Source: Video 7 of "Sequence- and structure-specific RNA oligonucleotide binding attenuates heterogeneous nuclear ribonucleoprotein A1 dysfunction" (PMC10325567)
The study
The authors use a light-controlled form of the RNA-binding protein hnRNPA1 (A1) in cultured human HEK293T cells, and test whether adding RNAs or short RNA oligonucleotides changes how A1 behaves in living cells.

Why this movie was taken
It is one of a series comparing no treatment, transfection reagent alone, and several RNAs. Cells express OptoA1: wild-type A1 fused to Cry2PHR, which self-associates under blue light, and to mCherry. They were transfected with LOW, a 27-nucleotide 2'OMe RNA oligonucleotide chosen for its low reported affinity for A1 (probably 1.0 µM; the movie's dose is not stated), then kept under 465 nm light for 240 min. Single greyscale panel showing mCherry (OptoA1), 40x oil objective. Images were acquired every 5 min; the 25-frame movie probably shows every second one. Clock printed in minutes, 0 to 240; scale bar 10 µm.

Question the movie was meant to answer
With this oligonucleotide present, does the distribution of OptoA1 in the cells change during blue light, and if so when, where and how?

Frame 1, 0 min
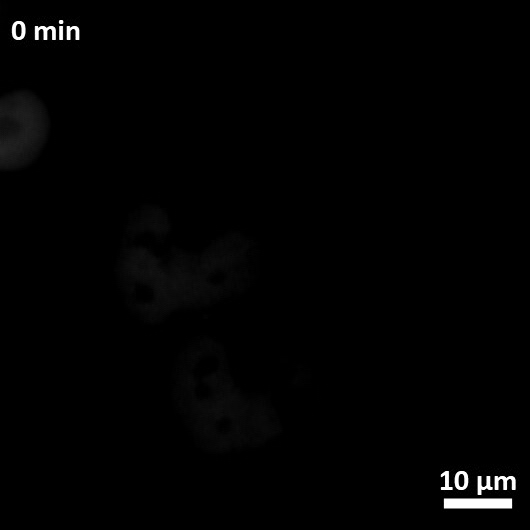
HnRNPA1 is an abundant RNA-binding protein that helps control splicing and mRNA export. It is known to shuttle between nucleus and cytoplasm but to reside mainly in the nucleus, returned there by transportin-1. Two RRM domains grip RNA, while its flexible glycine-rich tail makes weak self-contacts that can drive condensation and, in disease, aggregation. In OptoA1, Cry2PHR adds a switch: blue light makes it oligomerize, raising the local concentration of A1 tails until they may cluster. RNA bound to A1 could oppose that clustering, so a weakly binding oligonucleotide such as LOW tests whether affinity matters; if it does, LOW should protect poorly. The oligonucleotide itself is unlabelled, so its uptake by these cells cannot be seen.

At the start, OptoA1 is dispersed and apparently nuclear. The mCherry signal fills rounded or lobed bodies smoothly, and the dark holes inside them are probably nucleoli, from which the fusion is excluded. Little signal surrounds these bodies, so the cytoplasm holds too little OptoA1 to detect here. No puncta are resolved, although the weak signal could hide very small clusters. The cell at the edge carries more OptoA1 than the others, and because clustering depends on concentration, it might respond first.

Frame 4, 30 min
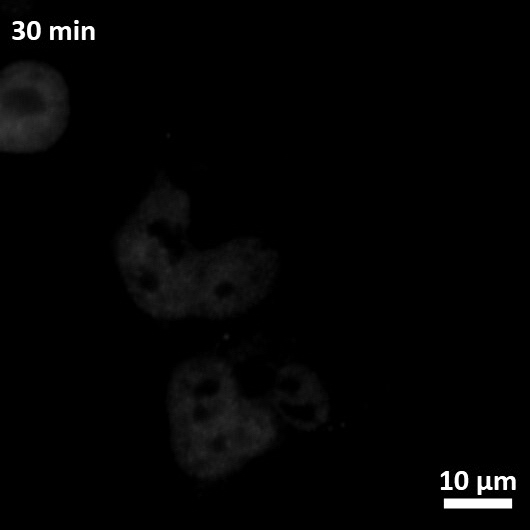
A small part of OptoA1 is now gathering into cytoplasmic puncta, while most of it stays dispersed in the nuclei. From 20 min, faint specks lie just outside the nuclei, and by 30 min a few sit between and beside them. The delay is not unusual for this fusion: in earlier work without added RNA, cytoplasmic OptoA1 clusters reached half-maximum after 55 min of blue light, whereas A1's tail without its RRMs took 5 min and clustered in nuclei (PMC7998649). RNA held by the RRMs may therefore restrain A1, and abundant nuclear RNA could explain why the sparser cytoplasmic pool condenses first. The specks could also be older vesicles or aggregates coming into focus.

The nuclei brighten steadily and a small, nucleolus-bearing one emerges beside the lower nucleus; continued synthesis and mCherry maturation could add OptoA1, but sharper edges suggest focus contributes. Their slight mottling is not yet convincing clustering. The edge cell, richest in OptoA1, has no clear puncta, but its cytoplasm is still below detection and partly out of view, so this says only that its nuclear pool resists clustering.

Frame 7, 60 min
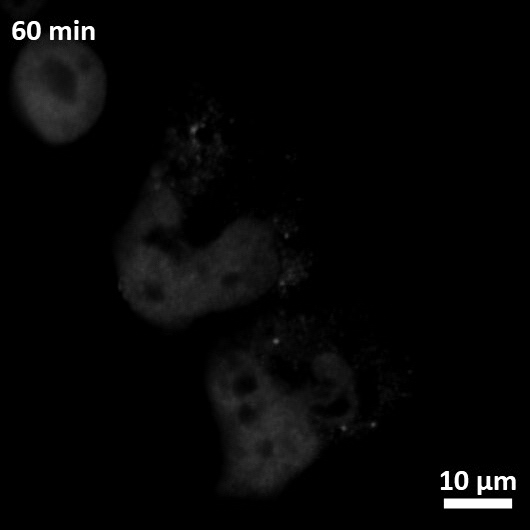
OptoA1 clustering is now spreading through the cytoplasm while the nuclear pool stays dispersed. Beyond the tip of the upper lobed nucleus, a few puncta at 40 min become a scatter by 50 min and a dense granular patch by 60 min. A second patch forms beside its other lobe, and finer granules appear around the lower nuclei. This stepwise build-up in several places favours new assembly over a few old aggregates drifting into view, although focus is shifting and mCherry-filled lysosomes remain possible. The granules stay small and numerous, as expected if many clusters nucleate separately and fuse little. They surround dark, rounded gaps, probably vesicles or vacuoles that exclude the protein.

The nuclei do not dim as the puncta multiply, so export of nuclear A1 on a large scale is not evident. Their mottling has not developed into clusters, and the OptoA1-rich edge cell still shows none. LOW therefore does not prevent cytoplasmic puncta here, but whether it delays them needs the untreated cells.

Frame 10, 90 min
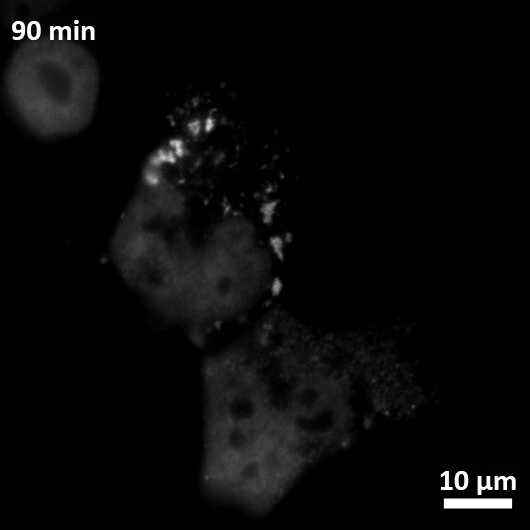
OptoA1's cytoplasmic clusters are now consolidating in the upper cell: fine granules give way to fewer, larger clumps, brighter than the nucleus. They coarsen by 70 min, line up beside one nuclear lobe by 80 min, and by 90 min form a knobbly arc at the other lobe's tip. The earlier suggestion that clusters fuse little no longer holds for this cell. The clumps stay jagged rather than rounding up as liquid droplets would, so granules are probably sticking together in a gel-like or solid state. Continued recruitment of soluble OptoA1 may add to them, and crowding between nucleus and cell margin may align them. Collection in lysosomes or on vesicles remains possible.

The lower cell keeps a denser field of fine granules, so cells differ in how far assembly has gone. No nucleus clearly dims or forms clusters, and the edge cell remains dispersed. With LOW presumably present, cytoplasmic OptoA1 can progress to large assemblies.

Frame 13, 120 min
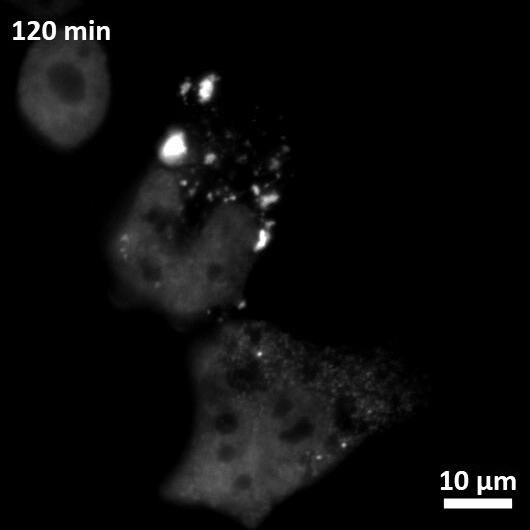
OptoA1's cytoplasmic assemblies in the upper cell are now joining into a few large masses. The knobbly arc at the nuclear lobe's tip shortens to two touching clumps by 100 min and becomes one compact mass, about 4 µm across, by 110 min, then changes little by 120 min. Fine granules thin out around it, suggesting capture by larger assemblies. Its smoother outline could mean slow, viscous fusion or tight packing of solid clumps; saturation hides its interior. Clumps beside the other lobe also merge but stay angular. A second clump gathers farther from the nucleus, about 9 to 10 µm from the mass, and grows between 100 and 110 min; whether its parts moved outward or assembled there cannot be followed at 10 min steps. Collection into a single perinuclear aggresome is not evident.

The lower cell keeps its fine granules, with a few brighter puncta near its margin. Its smooth body has drawn-out corners, unusual for a nucleus, so calling all that signal nuclear may have been wrong. New specks over the upper nucleus could lie in cytoplasm above or below it. The dispersed pool does not clearly dim, and the edge cell remains unclustered.

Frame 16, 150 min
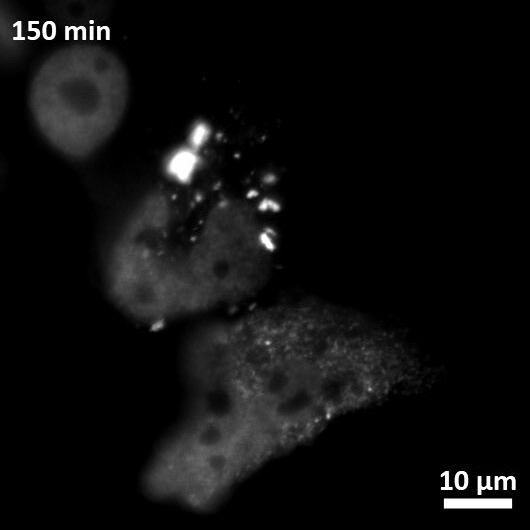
OptoA1's large assemblies in the upper cell are now meeting without merging, which points to a gel-like or solid state. The outer clump closes from about 10 to 5 µm of the big mass, centre to centre, by 130 min and touches it by 140 min, yet at 150 min the two are still distinct, joined by a narrow neck. Liquid droplets of this size would usually round up within minutes. The mass is angular again too, which weakens the viscous-fusion reading, though they might only overlap in depth. Motor-driven transport or cytoplasmic flow could have carried the outer clump inward. Fine granules keep thinning out nearby.

In the lower cell, granules spread over more of the body and brighten along its margin, but build no large mass. Its smooth region changes from pointed corners to a rounded lobe, supporting the doubt that it is all nucleus. The dispersed pools show no clear loss, and the edge cell remains unclustered.

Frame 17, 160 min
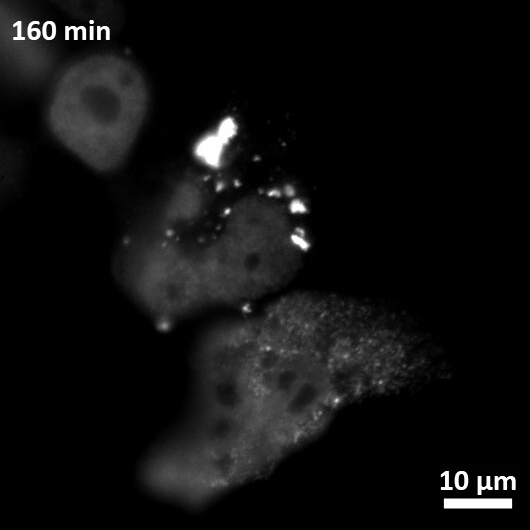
OptoA1's two big cytoplasmic assemblies in the upper cell are now adhering more firmly without becoming one round body. The narrow neck of 150 min is a broad junction by 160 min, yet both lobes and sharp corners persist. Growing contact with little relaxation fits sticky gel-like or solid material, perhaps cemented by newly recruited OptoA1, although saturation and rotation could exaggerate the bridge. The pair shifts several micrometres together with its nucleus, so this is mostly movement of the whole cell rather than transport within it. Beside the other lobe, a V-shaped pair compacts into one angular clump and neighbours draw closer along the nuclear edge.

In the lower cell, fine granules now outline a smooth oval holding dark nucleoli. This is the small nucleus that emerged early, still lying beside the larger one, so the cell is probably binucleate, or two cells overlap. The rounded lobe beyond both nuclei is therefore probably cytoplasm holding soluble OptoA1. The upper nucleus blurs at one lobe as focus shifts but forms no clusters, and the edge cell stays dispersed.

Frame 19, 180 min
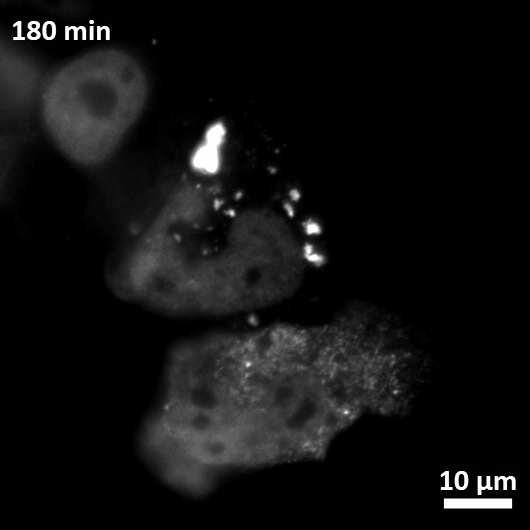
OptoA1's two large assemblies in the upper cell now behave as stuck, arrested material. The waist between them is still visible at 180 min, about 40 min after first contact, although their corners have softened and the pair has turned slightly. That fits a gel-like or solid state, with at most very slow relaxation. Beside the other nuclear lobe, the clump that looked compacted at 160 min opens into an L by 170 min, so that compaction was probably partly rotation or loose packing. Its neighbours swing around the lobe without merging, perhaps carried as the nucleus deepens into a horseshoe. No large clumps are seen joining in this interval, and the bright area of the joined mass stays near 22 µm².

The lower cell draws in its granule-rich end and reshapes its margin, yet its granules stay fine with only a few bright puncta. Its two nuclei, each with dark nucleoli, stay side by side within a shared smooth and granular region, which fits one binucleate cell or two tightly overlapping ones. Nuclear OptoA1 remains largely dispersed, and the edge cell shows no clear clusters.

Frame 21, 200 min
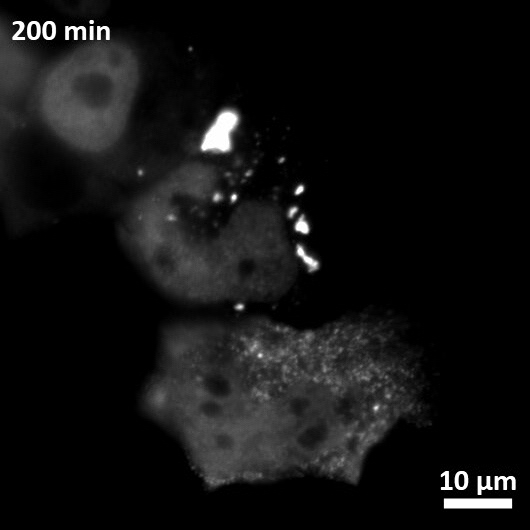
OptoA1's joined mass in the upper cell is now tightening slowly rather than growing. It shortens from about 8 to 7 µm and its waist becomes shallower, while its bright area stays at 21 to 23 µm². That fits very slow relaxation of gel-like material, although tilting in depth would also shorten it. A small clump sits beside its base at 190 min and is no longer separate at 200 min, when the base has a new pointed corner there, so it was probably captured, although it could have left focus. The L-shaped clump straightens into a knobbly rod, suggesting that it bends or turns at a loose joint, and its neighbours remain separate.

The lower cell spreads its rounded, blurred end into pointed, granule-lined corners with a concave edge between them, resembling adhesion sites under tension. Smooth signal reaches this margin, so soluble OptoA1 probably occupies its cytoplasm as well as both nuclei. Its granules look brighter and slightly coarser, partly through flattening into focus, yet none forms a large mass. Around the edge cell's nucleus, faint smooth cytoplasmic OptoA1 now becomes visible, with only one or two specks. Nuclear OptoA1 stays largely dispersed.

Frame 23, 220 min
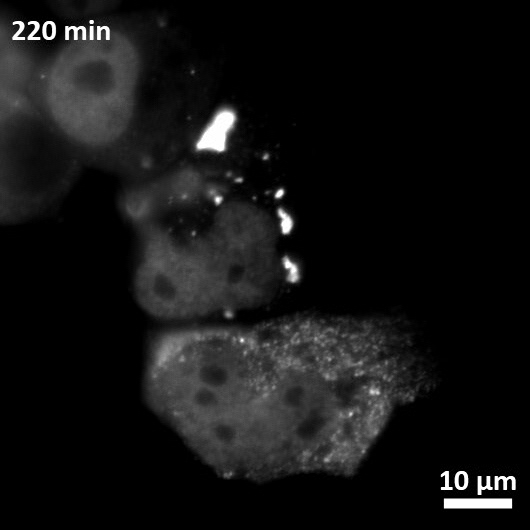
OptoA1's cytoplasmic clumps in the upper cell are still sticking on contact, even late in the illumination. Beside the nuclear lobe, a small clump closes on its larger neighbour by 210 min and by 220 min forms one knobbly, elongated body with it. The rod below shortens but stays lumpy and drifts from about 5 to 7 µm away, so nearby clumps need not coalesce; the reshaping cell probably carries them together or apart. The large joined mass keeps its size, waist and pointed base, as gel-like or solid material would, while fine granules nearby thin further.

In the lower cell, a smooth crescent brightens around the larger nucleus, strengthening the case for soluble cytoplasmic OptoA1, although cell thickness could add signal. Its granules remain numerous and small. The upper nucleus's far lobe dims and blurs as the cell reshapes, so this is not clear evidence of nuclear loss. The nuclear pools remain largely dispersed. The edge cell's cytoplasm now shows more smooth OptoA1 and a handful of small puncta, so its cytoplasmic pool is beginning to cluster while its nucleus does not. Beside it, another cell holds more OptoA1 around a large dark body, possibly its nucleus, than inside it; it is out of focus.

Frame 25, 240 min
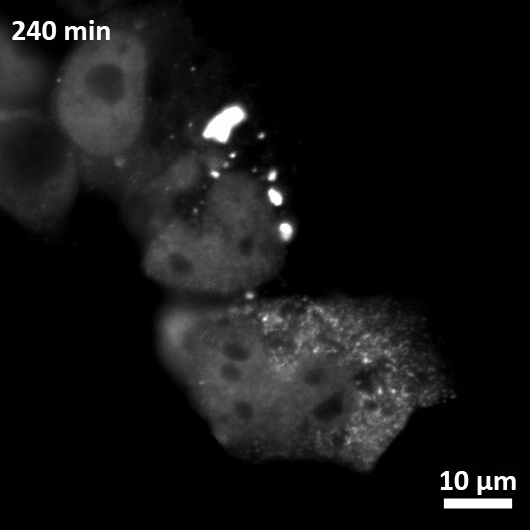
OptoA1's smaller cytoplasmic clumps in the upper cell are now compacting, while its largest assembly stays arrested. The knobbly body beside the nuclear lobe becomes a smooth oval by 230 min, and the rod curls into a hook, then a rounded clump with a short tail by 240 min. Slow relaxation of gel-like material may round small clumps first, although rotation or saturation could also hide their knobs. The two clumps return from about 7 to 5 µm apart without joining. The large mass turns as a unit, about 7 µm long throughout, keeping its waist and pointed base.

In the lower cell, the smooth crescent blurs into a rounded lobe as that end reshapes, while its granules gather into slightly coarser patches but no large mass. Nuclear OptoA1 remains largely dispersed. The edge cell's cytoplasm has brightened further and carries scattered small puncta, though no large assemblies, so it resembles an early stage of the response in its neighbours. Over 240 min, LOW therefore did not prevent cytoplasmic OptoA1 assembly, but timing and extent varied between cells, and judging partial protection requires many cells under each treatment.

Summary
HnRNPA1 resides mainly in the nucleus but shuttles through the cytoplasm. In OptoA1, blue light makes Cry2PHR oligomerize, crowding A1's sticky tails until they may condense. At 0 min OptoA1 is dim, dispersed and apparently nuclear, excluded from probable nucleoli. Cytoplasmic specks appear from 20 min and become granular patches by 50–60 min. In the upper cell, granules coarsen into jagged clumps by 90 min and a compact mass by 110 min. A second clump touches it at 140 min; the pair shortens from about 10 to 7 µm by 200 min, then keeps its size and non-round outline to 240 min, suggesting gel-like or solid material, although saturation hides the interior. Smaller clumps keep joining and some become rounder late. The lower cell, with two nuclei visible almost throughout, keeps many fine granules that brighten and coarsen slightly. The edge cell shows smooth cytoplasmic OptoA1 only from about 190 min, then scattered small puncta. Nuclear OptoA1 stays largely dispersed and does not fall: nuclear signal rises roughly four- to eightfold over the movie. Synthesis, mCherry maturation and focus probably all contribute, so total protein was not constant.

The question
Yes, OptoA1 redistributes despite LOW treatment: some gathers into cytoplasmic puncta from 20–30 min, into patches by 60 min and into large assemblies from 90 min, persisting to 240 min. The 0, 60, 90, 150 and 240 min frames show this best. The movie clearly answers when and where distribution changes in these few cells. It only partly addresses LOW's effect, because uptake is invisible and the dose uncertain. In the companion movies, untreated and reagent-only cells also form cytoplasmic puncta by 20–40 min and large clumps by 50–90 min. LOW-treated cells look broadly similar, and their largest mass exceeds any clump there. MAX-treated cells keep mostly fine granules and IRES RNA-treated cells small separate puncta, while MED-treated cells build large clumps only from about 190 min. That order fits an effect of affinity, but each movie is one field with different starting brightness, and cells within one field differ as much. Earlier dark controls showed no OptoA1 clusters over 180 min (PMC7998649), supporting light as the cause.

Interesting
First, clustering is cytoplasmic although nuclei hold abundant OptoA1. Full-length OptoA1 behaved this way before, whereas A1's tail without its RRMs clustered rapidly in nuclei (PMC7998649), so RNA binding may keep nuclear A1 soluble. I am confident of the pattern, less of the cause. RRM point mutants that keep the rest of A1 would test it.

Second, the upper cell builds large masses, the lower keeps fine granules, and the initially brightest edge cell forms small puncta only after its cytoplasmic pool appears. Cytoplasmic rather than nuclear OptoA1 level may set the timing; oligonucleotide uptake or transport might also differ. The contrast is clear but involves few cells. Labelled LOW, expression measurements and microtubule disruption could separate these explanations.

Third, the material and identity of the assemblies are open. OptoA1 clusters in earlier work contained the stress-granule proteins G3BP1 and TDP-43, and about two thirds dissolved within 60 min of ending a 120 min exposure (PMC7998649), so these may be stress-granule-like and not irreversible. Photobleaching and light withdrawal at 240 min would test arrest; G3BP1 and lysosome markers would identify them. Because nuclei do not dim, newly made OptoA1 may be captured before import; cycloheximide with unsaturated volume imaging would test that.

